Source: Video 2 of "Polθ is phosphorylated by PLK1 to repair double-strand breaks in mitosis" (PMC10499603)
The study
The authors use live and fixed imaging, biochemistry and repair assays in cultured human cells to ask when in the cell cycle the DNA repair polymerase Polθ acts on double-strand breaks, how it is regulated, and how this depends on homologous recombination.

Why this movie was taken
It follows Polθ in cells with intact BRCA2 after replication stress. The cells are RPE-1 (human retinal epithelium; TP53 and POLQ knocked out, called wild type here) expressing GFP-Polθ (green) and mCherry-PCNA (red), whose changing nuclear pattern is used to tell cell cycle phases. By the general methods, aphidicolin, which slows DNA replication, was given for 24 h (1.6 µM unless stated otherwise) and removed 3 h before filming. Single panel, spinning-disk confocal, 40× objective, one frame every 10 min; the printed clock runs from 0 to 620 min. The phase is printed at lower right: S in the first frame, G1 in the last, although the caption says G2-M-G1. The scale bar has no printed length (the paper's default is 5 µm).

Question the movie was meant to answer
How is Polθ distributed in the cell after replication stress, and does this change with cell cycle phase?

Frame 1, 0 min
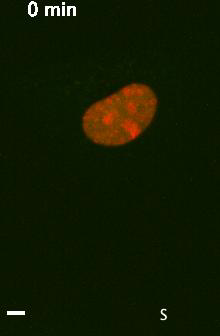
This is a single human RPE-1 nucleus coming out of replication stress. PCNA is the sliding clamp that tethers polymerases to DNA, so it clusters where replication is under way and otherwise spreads through the nucleoplasm. Polθ repairs double-strand breaks by end joining: it anneals short matching sequences on resected ends and fills the gaps. Homologous recombination, which depends on BRCA2 loading RAD51, handles many of the same breaks and is intact here. Aphidicolin slows replicative polymerases, and cells can carry under-replicated or broken DNA beyond S phase. The experiment asks where Polθ goes as this cell progresses, and whether it gathers at probable damage sites in a particular phase.

The cell is labelled S, and fine PCNA spots scattered through the nucleus fit active replication sites. The clamp protein also fills a few much larger bodies, inside the nucleus and against its edge. These could be late-replicating heterochromatin or clamp held at stressed DNA, but nucleoli that retain mCherry-PCNA would look similar, and the pattern alone cannot tell. Polθ is nuclear and spread fairly evenly, with no distinct foci that I can resolve. Polθ is therefore present during S but not visibly concentrated; lesions may still exist, and small or brief assemblies could be missed. The smooth, intact nuclear outline shows that mitosis has not begun.

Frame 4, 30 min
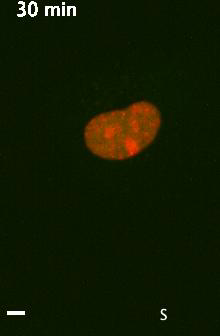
The cell is still in S phase, and its fine scattered PCNA spots persist over these 30 min, so replication sites remain active or stalled across the nucleus. The four larger PCNA bodies keep the same relative places, and the one against the nuclear edge draws into a more compact shape. Persistence would fit late replication of heterochromatin, in which individual clamps turn over as neighbouring replicons fire and finish, or forks slowed by aphidicolin that hold the clamp in place. It would equally fit a stable compartment such as a nucleolus that retains the tagged protein, and PCNA alone cannot separate these.

Polθ remains spread through the nucleus and does not gather at the spots or at the larger bodies, so neither visibly recruits it. The nucleus shifts and one side becomes indented, probably under cytoskeletal forces as the cell moves; its sharp boundary indicates that the envelope is still intact.

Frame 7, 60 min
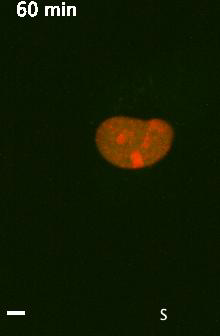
The cell is finishing much of its visible replication, because the small PCNA spots that were scattered through the nucleus at 30 min fade and leave a smoother nucleoplasmic pool. Clamps are probably being unloaded where DNA synthesis and Okazaki fragment ligation are complete, a job done by the ATAD5 complex in human cells. A small focus shift could hide some spots, but their loss is progressive while the larger bodies stay sharp.

Those larger bodies, at the nuclear edge, in the interior and in the smaller lobe, do not fade with the spots. Either they are domains still being copied or stalled, or they are a different kind of structure that simply retains PCNA; their failure to change with the rest favours caution about calling them replication sites.

Polθ remains diffuse in the nucleus, with no resolvable foci either at the large bodies or where the small spots disappeared, so finishing replication there does not visibly recruit it. The nucleus drifts and turns slightly, carrying its bodies with it.

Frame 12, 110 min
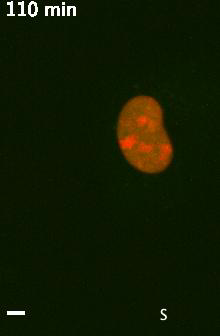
The cell is still labelled S, but its scattered replication spots have gone by about 80 min and only the four large PCNA bodies remain: the nuclear-edge body, two interior ones and the one in the smaller lobe. Only the faint signal beside one interior body weakens. If the bodies are heterochromatin, its last copying is slow or stalled after aphidicolin; if they are a compartment such as nucleoli, little replication is visible any more. Their near-constancy over 50 min while the fine spots disappear makes the second reading worth holding open.

The nucleus turns through well over 45° in the plane of the cell, carrying the bodies in nearly the same order, so chromatin and envelope rotate together. Microtubule motors pulling on the envelope, or the whole cell turning, probably drive this; the cytoplasm is too dim to tell which.

Nuclear Polθ rises by about a seventh from 60 to 110 min, somewhat more than PCNA, yet it stays diffuse and forms no foci I can resolve.

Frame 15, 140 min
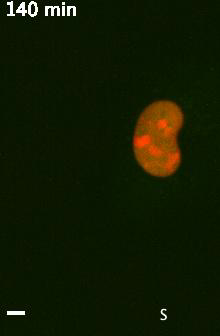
The cell keeps its late-S label and the same four large PCNA bodies after another 30 min, so nothing visible marks further progress of replication. The faint site beside the body in the larger lobe becomes distinct again by 120 min and stays so, so its earlier weakening was not a lasting loss. New origins firing in that chromatin could reload the clamp, but a small tilt of the nucleus through the focal plane would look the same. A pattern that holds for over two hours could be slow or stalled copying of heterochromatin after aphidicolin, or a nuclear compartment that holds the tagged clamp without replicating.

The nucleus drifts and its indentation deepens without disturbing the order of the bodies, so cytoskeletal forces are probably bending an intact envelope while chromatin keeps its arrangement.

Polθ stays diffuse in the nucleus with no resolvable foci. Time spent in S after this stress is therefore not enough, so far, to concentrate it visibly.

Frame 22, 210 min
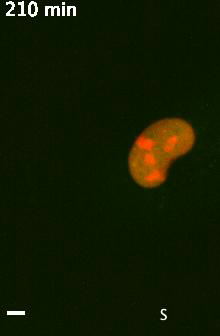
The cell builds up Polθ in its nucleus without gathering it anywhere: total nuclear Polθ climbs by about a sixth from 140 to 210 min and is by now about half above its starting level, while PCNA has gained only about an eighth. More synthesis or import of the tagged protein could explain the rise, and the smaller PCNA change makes a focus drift alone unlikely. Polθ still forms no resolvable foci, so more protein during S does not mean visible recruitment.

All four main PCNA bodies persist, about six and a half hours after aphidicolin was removed. The one in the smaller lobe draws from a diffuse patch into a tighter, stronger one, while the body in the larger lobe and its faint neighbour end as one elongated mass. Forks firing in neighbouring chromatin could redistribute the clamp, but chromatin folding or nuclear tilt could reshape nucleoli in the same way.

The nucleus turns and bends more sharply around its indentation, with the bodies kept in order. In many cells the centrosome and its microtubules occupy such a hollow, and they may be pressing here, but neither is labelled.

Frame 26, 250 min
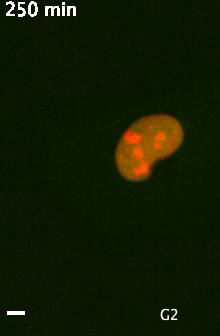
By the printed label, the cell has now passed from S into G2: bulk replication is judged complete, with the DNA duplicated and mitosis still ahead. PCNA itself changes little at this boundary. The nucleoplasmic pool is no smoother than during the preceding two hours, and the four large PCNA bodies cross almost unchanged. That counts against their being domains in active bulk replication. They may instead be nuclear compartments holding mCherry-PCNA, perhaps nucleoli, whose number and size would fit, although PCNA is not usually concentrated there. Retained clamp at stressed sites or some residual synthesis is also possible, and there is no nucleolar or DNA-synthesis marker to decide. The elongated body in the larger lobe separates into two at 220 min and is still divided at 250 min.

Nuclear Polθ levels off at about one and a half times its starting amount and remains diffuse, without convincing foci, so reaching G2 has not visibly concentrated it yet. The nucleus stays intact and indented, with no sign of mitotic entry.

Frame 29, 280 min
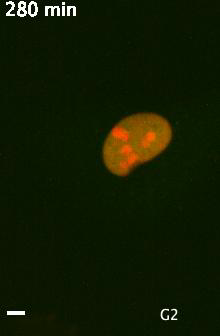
The cell continues through G2 with its envelope intact and no visible step toward mitosis. The four main PCNA bodies persist for another 30 min after the G2 label appears, which further disfavours sites of active bulk replication and keeps nucleoli, or clamp retained on stressed DNA, as candidates. Nucleoli normally disassemble as cells enter mitosis and re-form in G1, so the bodies' fate there will help, although it cannot prove their identity. The pair in the larger lobe joins and separates between frames; tilt or small chromatin movements are likelier than new synthesis.

By 280 min the indentation is shallower and the body beside it has loosened into a larger and a fainter part, probably because the force bending the nucleus has eased and the chromatin there has shifted with the envelope.

Polθ stays diffuse in the nucleus, with no lasting foci, so early G2 has not visibly concentrated it.

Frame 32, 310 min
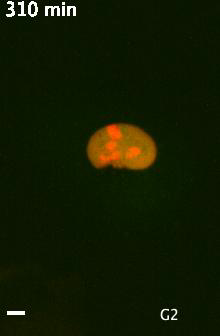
The cell remains in G2, and the forces acting on its nucleus have picked up again rather than eased, so I was wrong to take the shallower indentation at 280 min as a lasting release. The nucleus turns by roughly 20-40°, and by 310 min the hollow has sharpened into a narrow notch with a ragged margin. In other human cells, dynein gathers on the nuclear envelope in G2, ties the centrosomes to it and can help dent it before breakdown. That is a plausible cause here, but the same site was already indented in S, so the notch is not evidence of imminent mitosis. The nuclear signal is still sharply confined elsewhere, so the envelope has not broken down.

The PCNA bodies persist an hour or more into G2. Those beside the notch shift with it, and the larger-lobe body moves closer to them as the nucleus bends, so deformation explains their rearrangement better than new synthesis.

Polθ stays diffuse in the nucleus, with no lasting foci.

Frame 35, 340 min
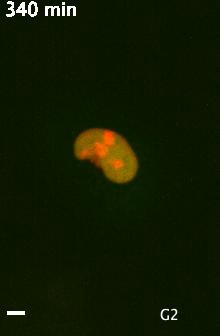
The cell is still in G2, and the force on its nucleus now bends the whole organelle rather than pinching one point. The narrow notch of 310 min opens into a broad hollow, and the nucleus curls into a slimmer kidney shape as it turns, its projected area falling by about a tenth. A nucleus growing thicker or tilting on edge would do this as well as true compaction. A centrosome and its microtubules pressing or pulling on the envelope remain my best guess for the force. The hollow's ragged, dim margin may be a thin or folded part of the nucleus, because Polθ and PCNA remain confined to the nucleus.

Two PCNA bodies beside the hollow press into one mass by 330 min and stay joined, while the larger-lobe body shrinks in outline. Nucleoli can fuse on contact, but bending could simply overlap separate bodies.

The nucleoplasmic balance moves further toward Polθ. Over these 30 min this comes mainly from PCNA falling by about a tenth, while total nuclear Polθ does not rise, so Polθ is not accumulating now; a changed focal slice or mCherry bleaching could contribute. Polθ still forms no lasting foci, so this is not visible recruitment to damage.

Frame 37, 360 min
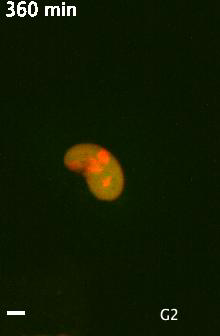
The cell is still in G2, and its intact nucleus keeps the kidney shape while drifting through the cell. The dim, ragged margin in the hollow recedes by 360 min to a smoother edge, so it was more likely a fold or thin flap of nucleus than a weak point in the envelope. The bending force is evidently sustained.

The PCNA bodies keep their order. The mass formed by two of them stays joined for a third frame and now lies almost against the nuclear-edge body, as expected when bending crowds the waist of the nucleus. The smaller-lobe body blurs, probably because that lobe tilts out of focus, so I would not read it as clamp unloading.

The nucleoplasmic balance dips slightly back toward PCNA but stays well above its value at the start of the movie and above that at 310 min. The long-term rise of Polθ relative to PCNA therefore holds, and frame-to-frame wobbles probably reflect which slice of the bent nucleus is in focus. Polθ has no spots above its ordinary grain, so it has not begun to form repair foci.

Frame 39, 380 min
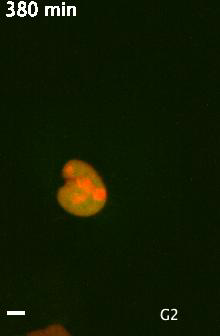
The cell remains in G2, and the force on its nucleus is folding it further. By 380 min the two lobes have drawn toward each other, the nucleus is shorter and more compact, and the hollow has narrowed to a deep notch as the nucleus turns by roughly 30°. A centrosome with its microtubules in the notch is still my guess. Cell rounding before mitosis could also compact a nucleus, but the sharp nuclear edge and the lack of visible chromosome condensation give no sign of entry yet.

The smaller-lobe PCNA body is distinct again, which supports tilt rather than clamp unloading for its earlier blur. The larger-lobe body spreads and softens, and the joined mass shows two parts again, so overlap during bending now looks likelier than fusion.

Polθ stays nuclear and as evenly grained as before, without spots that persist from one frame to the next, so G2 still brings no convincing recruitment.

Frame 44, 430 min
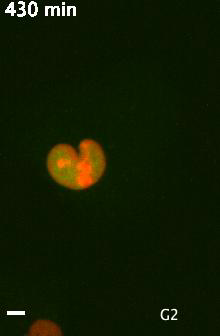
The cell is still in G2, and its nucleus is being turned and folded almost into two lobes. It rotates by more than 45°. The notch opens into a shallow dent around 400-410 min, then closes by 430 min into a narrow cleft between the lobes. So the folding I described at 380 min was not steady, which suggests a fluctuating cytoskeletal pull or push, perhaps from the unlabelled centrosome. Both proteins remain nuclear, so the envelope still holds.

The PCNA bodies keep their order. The smaller-lobe body, the joined mass and the nuclear-edge body line up along the fold, while the larger-lobe body splits at 410 min and then rejoins. Their survival about three hours into G2 further disfavours bulk replication sites.

Polθ looks more mottled at 430 min, with grainy patches in both lobes. Early chromatin condensation could unmask such texture, or Polθ could be starting to gather, but it appears in one frame and resolves into no distinct foci. I would call it neither repair recruitment nor prophase yet.

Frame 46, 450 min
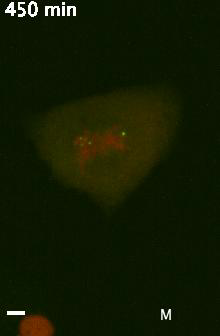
The cell has entered mitosis, and Polθ now gathers into distinct foci for the first time. By 440 min the nuclear envelope has broken down: both proteins spill into the cytoplasm and reveal the cell's outline, while the nuclear region becomes ragged and clumped. The grainy texture at 430 min was therefore probably chromatin condensing in prophase.

By 450 min several Polθ foci stand out, one strong focus at one end of an irregular band of weak PCNA signal and a small cluster at the other. The band is probably condensed chromosomes gathering at the cell centre. Several unequal foci suggest DNA lesions carried through G2 rather than two centrosomes, but no damage marker confirms this. In other work, mitosis suppresses homologous recombination, and PLK1 phosphorylates Polθ and promotes its recruitment to breaks; similar control could act here.

The large PCNA bodies survive at 440 min but dissolve by 450 min, which fits nucleolar disassembly, although clamp release from chromatin remains possible.

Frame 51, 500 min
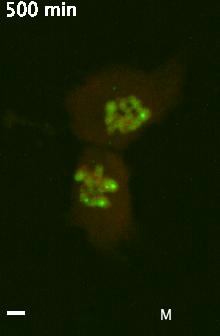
The cell divides, carrying its Polθ foci through chromosome segregation, then rapidly concentrates Polθ in both daughters' re-forming nuclei. The weak PCNA band is a metaphase plate: it splits into two masses by 480 min, and two separate daughters stand apart by 490 min. Most foci sit at the plate's edges, which argues against centrosomes, but at 470 min one dimmer focus lies off the plate toward one pole. It could be an unaligned chromosome or fragment, or a spindle pole, though no partner appears on the other side. In anaphase several foci lie between the separating masses, and at 490 min each daughter holds two clear ones: one beside its chromatin and one trailing on the side facing its sister. They probably mark lagging broken fragments or incompletely separated DNA, though neither DNA nor damage is labelled.

By 500 min Polθ fills irregular, lobed chromatin masses while cytoplasm retains relatively more PCNA. Envelope reassembly with faster Polθ import, or broad chromatin binding as mitotic phosphorylation falls, could explain this, so the bulk signal is not damage recruitment. Brighter spots within it may be retained foci; faint ones outside could be excluded fragments.

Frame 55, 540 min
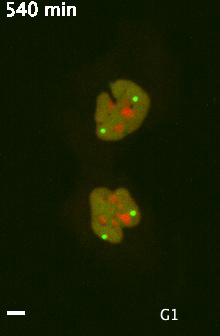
Both daughters enter G1 and rebuild their nuclei, yet each keeps two strong Polθ foci. The lobed chromatin masses expand into smoother nuclei as PCNA drains from the cytoplasm into them, so nuclear import is working again. The broad Polθ enrichment of 500 min evens out by about 520 min, so it was a brief mitotic-exit state.

The two main foci instead sharpen and persist, while a fainter third spot in each nucleus fades by about 530 min. In one daughter, two close pairs at 510 min each become a single focus by 520 min, probably by coalescing, though one of each pair may have dispersed or left focus. Matching numbers of strong foci in the sisters could reflect damage at related loci passed to both, much as 53BP1 bodies mark inherited replication lesions in other cells. Persistence could mean unfinished repair or lingering Polθ assemblies.

The PCNA bodies re-form from 510 min and grow, without S phase, and Polθ is somewhat depleted from them. This favours nucleoli over replication domains for the similar bodies seen before mitosis.

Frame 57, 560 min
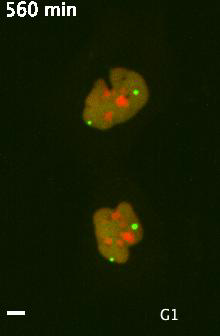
Both daughters keep their two Polθ foci as G1 proceeds, but the two foci in each nucleus now behave differently. The one near the largest PCNA body stays strong, while the one at the nuclear edge loses about half its Polθ over 20 min and ends right against the boundary. The same split in both sisters strengthens the idea that paired foci mark related loci, without proving it. The edge foci may be losing Polθ as repair nears completion, or the nuclear rim may be moving out of focus as the daughters spread. Neither has vanished, so I would not call repair finished.

The daughters move apart, and one nucleus lengthens, probably as the cells reattach and spread. The cytoplasmic PCNA haze fades, and the nucleoplasmic balance shifts toward PCNA mainly because PCNA rises by about a sixth while diffuse Polθ is almost steady, as expected from continued PCNA import. The PCNA bodies sharpen, as maturing nucleoli would, and Polθ does not concentrate in them.

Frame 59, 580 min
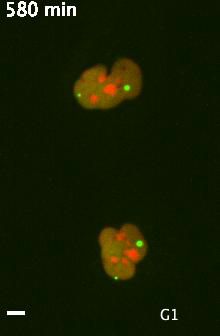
Both daughters stay in G1, and Polθ is being lost from one of each nucleus's two foci while the other holds. The nuclear-edge focus becomes smaller and weaker in both sisters by 580 min, while the focus near the largest PCNA body remains strong. Bleaching should dim both, so it does not explain the difference. In one daughter the fading focus now lies just inside a sharp nuclear boundary, which makes a defocused rim less likely than I suggested at 560 min, though a small depth change remains possible. Polθ is probably dissociating as that lesion is repaired or its assembly breaks down; the stronger focus may hold more damage or be slower to resolve. Repair itself is not measured here.

The daughters keep separating, and one nucleus turns by about 25° and bends at its notch, probably through cytoskeletal forces as the cells migrate. The PCNA bodies keep their order, still without concentrating Polθ, and diffuse Polθ stays even.

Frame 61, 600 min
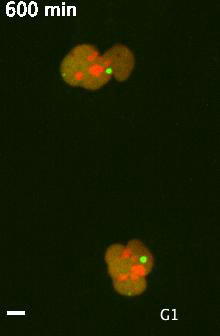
Polθ is almost gone from the weaker focus in both daughters, while the partner focus in each nucleus stays strong. The edge foci dim steadily through 590 min to barely visible specks by 600 min, nearly in step. In one daughter the fading focus sits clearly inside the boundary at 590 min, which further favours real Polθ release over a defocused rim. Sister lesions of the same origin and age may be resolving on a similar schedule, but release could also be disassembly without completed repair.

One nucleus is squeezed to a narrow neck by clefts on both sides, probably by cytoskeletal forces as the cell migrates. The strong focus moves from the smaller lobe to the neck, closer to the largest PCNA body, yet survives the deformation. That lobe is dimmer in both proteins, perhaps because it is thinner or slightly out of focus. The daughters keep separating, and diffuse Polθ forms no new foci in G1.

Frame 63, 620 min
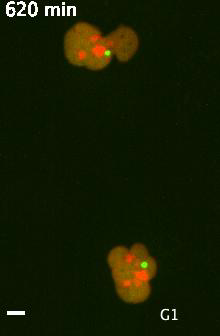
Both G1 daughters have now lost visible Polθ from their weaker focus, at the edge of one nucleus by 610 min and of the other by 620 min, while the partner focus persists in each at steady strength. Near-matching loss in sisters favours lesions of similar age being resolved, or their Polθ assemblies breaking down, though a very small remnant could escape detection. The strong foci have lasted about two hours since the daughters' nuclei re-formed, so some damage may need longer repair. One strong focus now touches the largest PCNA body, but only because the nuclear neck shifts; Polθ does not spread into that body.

The other nucleus stays lobed. I have credited cytoskeletal forces, but both nuclei re-formed lobed after division, so imperfect chromosome segregation may contribute.

In this one cell, Polθ is diffuse through S and G2, first forms clear foci in mitosis, and keeps some in G1, despite intact BRCA2. Without a damage marker, repair at these foci remains inferred.

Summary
Polθ joins broken DNA ends by annealing short matching sequences and filling the gaps, while BRCA2-dependent recombination handles many of the same breaks. After aphidicolin, this cell kept Polθ diffuse in an intact nucleus through S (labelled to 240 min) and G2 (from 250 min), although its total nuclear Polθ rose by about half by 240 min. Fine PCNA spots, the likeliest replication sites, faded by about 80 min; the large PCNA bodies persisted and were probably not bulk replication sites. The envelope broke down by 440 min, and Polθ formed distinct foci by 450 min. Chromosomes separated by 480 min with several foci between them, and two daughters stood apart by 490 min. At 500 min Polθ briefly enriched across both lobed chromatin masses, evening out by about 520 min as nuclei re-formed. Each G1 daughter then held two strong foci. Both lost the weaker one by 610-620 min and kept the other. These foci probably mark DNA damage carried through mitosis, perhaps repaired at different rates, but neither damage nor repair was labelled.

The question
For this cell the movie answers clearly: Polθ distribution changes with phase. It is nuclear and diffuse in S (0, 210 min) and G2 (360 min), gathers into foci in mitosis (450 min; brighter spots within broad enrichment at 500 min), and persists as one focus per daughter in G1 (620 min). The G1 foci stand out against nucleoplasmic Polθ, so similar foci in S or G2 should have been visible; small or brief ones could be missed. That caveat matters, because a companion wild-type cell given aphidicolin shows small Polθ foci in S. Another cell with wild-type Polθ repeats the sequence seen here, diffuse in S and G2 and focal in M and G1, whereas a BRCA2-deficient cell forms large foci while still labelled G2. The answer is partial more widely: these are single TP53-null cells without a damage marker. The movie shows timing, not what controls recruitment or whether repair succeeds; in other work, PLK1 phosphorylation drives mitotic recruitment (reviewed in PMC12426944).

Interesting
First, both sisters keep two strong foci and lose one nearly in step. Damage at related loci could be resolving on similar schedules. I am confident of the loss, only moderately of the pairing, since the daughters in the companion cell hold unequal numbers. Co-imaging MDC1 and 53BP1, locus-specific FISH and a catalytically dead Polθ could separate repair from mere disassembly.

Second, Polθ floods the chromatin masses at 500 min while cytoplasm retains relatively more PCNA. This could be fast import or broad chromatin binding as mitotic phosphorylation falls. The enrichment is clear, its cause uncertain. An import reporter, a lamin marker, FRAP and PLK1-site mutants would help.

Third, the PCNA bodies cross from S into G2, dissolve by 450 min and re-form in G1, and similar bodies persist from S into G2 in the companion cell. They are probably nucleoli, which would complicate using PCNA patches to judge phase: nothing in the PCNA pattern changes here when the label turns from S to G2. I am fairly sure they are not all replication sites, less sure of their identity. Nucleolar co-labelling and EdU, with endogenously tagged PCNA, would test this.

